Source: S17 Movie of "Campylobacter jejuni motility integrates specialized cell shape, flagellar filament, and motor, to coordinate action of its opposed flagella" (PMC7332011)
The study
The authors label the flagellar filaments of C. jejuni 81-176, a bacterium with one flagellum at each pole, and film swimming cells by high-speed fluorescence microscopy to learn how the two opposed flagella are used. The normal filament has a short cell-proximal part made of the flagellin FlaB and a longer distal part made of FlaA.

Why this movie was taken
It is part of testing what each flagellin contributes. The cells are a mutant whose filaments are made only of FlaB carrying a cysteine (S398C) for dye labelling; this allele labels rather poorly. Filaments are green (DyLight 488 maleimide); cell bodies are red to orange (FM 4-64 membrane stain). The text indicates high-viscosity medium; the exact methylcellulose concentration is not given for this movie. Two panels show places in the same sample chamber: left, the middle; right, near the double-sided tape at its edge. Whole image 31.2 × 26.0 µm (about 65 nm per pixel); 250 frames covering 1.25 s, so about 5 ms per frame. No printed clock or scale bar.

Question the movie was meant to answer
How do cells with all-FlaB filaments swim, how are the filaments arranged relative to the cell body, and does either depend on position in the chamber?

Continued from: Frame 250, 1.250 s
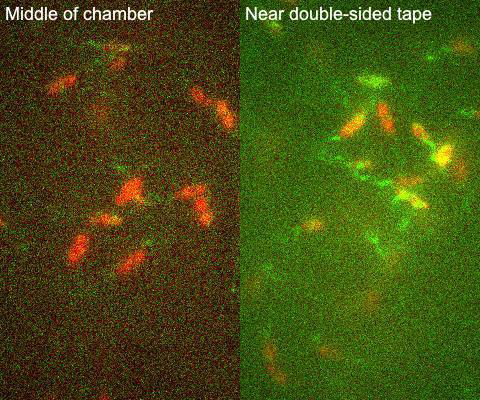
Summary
*C. jejuni* swims with a rotary motor and helical filament at each pole. From other work, the rear filament pushes while the front one wraps around the body and adds thrust, helped by high viscosity (PMC10790790). Here every filament is FlaB.

Near the tape, the runners made 60–90 µm/s, body first with a filament trailing (from 0.065 s); others made 25–45 µm/s. Dye covered many bodies, and slanted bands crossed some (about 0.427, 0.577–0.592 and 1.084–1.109 s), as expected of a wrapped front filament. One cell freed its front filament by 0.161–0.181 s and seemed to rewrap it by 0.236 s. Some cells stalled with both filaments out, but others ran fast that way (0.437–0.472 and 1.064 s). Cells reversed near 0.26, 0.743, 0.82 and 1.14 s, the first two as a front filament came off the body.

Mid-chamber, cells mostly made 10–34 µm/s or barely moved. At least seven held filaments out at both poles. Two reversed, near 0.27 and 0.86 s, with a filament staying extended throughout.

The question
The movie largely answers this. All-FlaB cells swim and reverse in both places, and position affects both speed and arrangement. Cells near the tape are roughly three times faster. There, dye averaged along individual cells lies over the body and behind it, with little ahead, as expected of a wrapped leading and an extended trailing filament. Mid-chamber, dye lies ahead of the body at least as much as behind, and bodies carry little, so leading filaments are mostly unwrapped. Slower cells near the tape keep the tape pattern, so arrangement is not simply a readout of speed.

Both rules have exceptions: fast cells with unwrapped front filaments near the tape, and two dye-covered, possibly wrapped bodies mid-chamber after about 1.03 s. Weak labelling, fading dye mid-chamber and overlap prevent an exact count. Without FlaA or wild-type cells here, neither effect can be assigned to FlaB; another movie of the study reports impaired wrapping when FlaB runs the length of the filament.

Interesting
First, the difference over one chamber suggests a local energy limit. Oxygen may enter near the tape, where wild-type cells gather by aerotaxis in the study's other movies. Higher proton motive force could raise torque, and torque could help wrap FlaB. I am confident of the difference, not the cause. Mapping oxygen, then adding or removing it while tracking speed and wrapping, would test this.

Second, some cells run fast with a filament unwrapped ahead (0.437–0.472, 1.064 s). The front motor may idle, or both may turn while the filaments differ in length or shape, which the authors favour for their CheY-less cells. I am fairly sure of the arrangement, unsure of the motors. Faster imaging of filament rotation at both poles would show it.

Third, reversal seems to take two forms. Near the tape a wrapped filament comes off and pushes (0.26, 0.743 s); mid-chamber the visible filament changes from leading to trailing, or the reverse, without wrapping (0.27, 0.86 s). Perhaps the mid-chamber motor simply switches rotation. I hold this moderately, from few cells, with an unseen second filament possible. Filming many reversals across the chamber, with non-switching CheY mutants as a control, would test it.

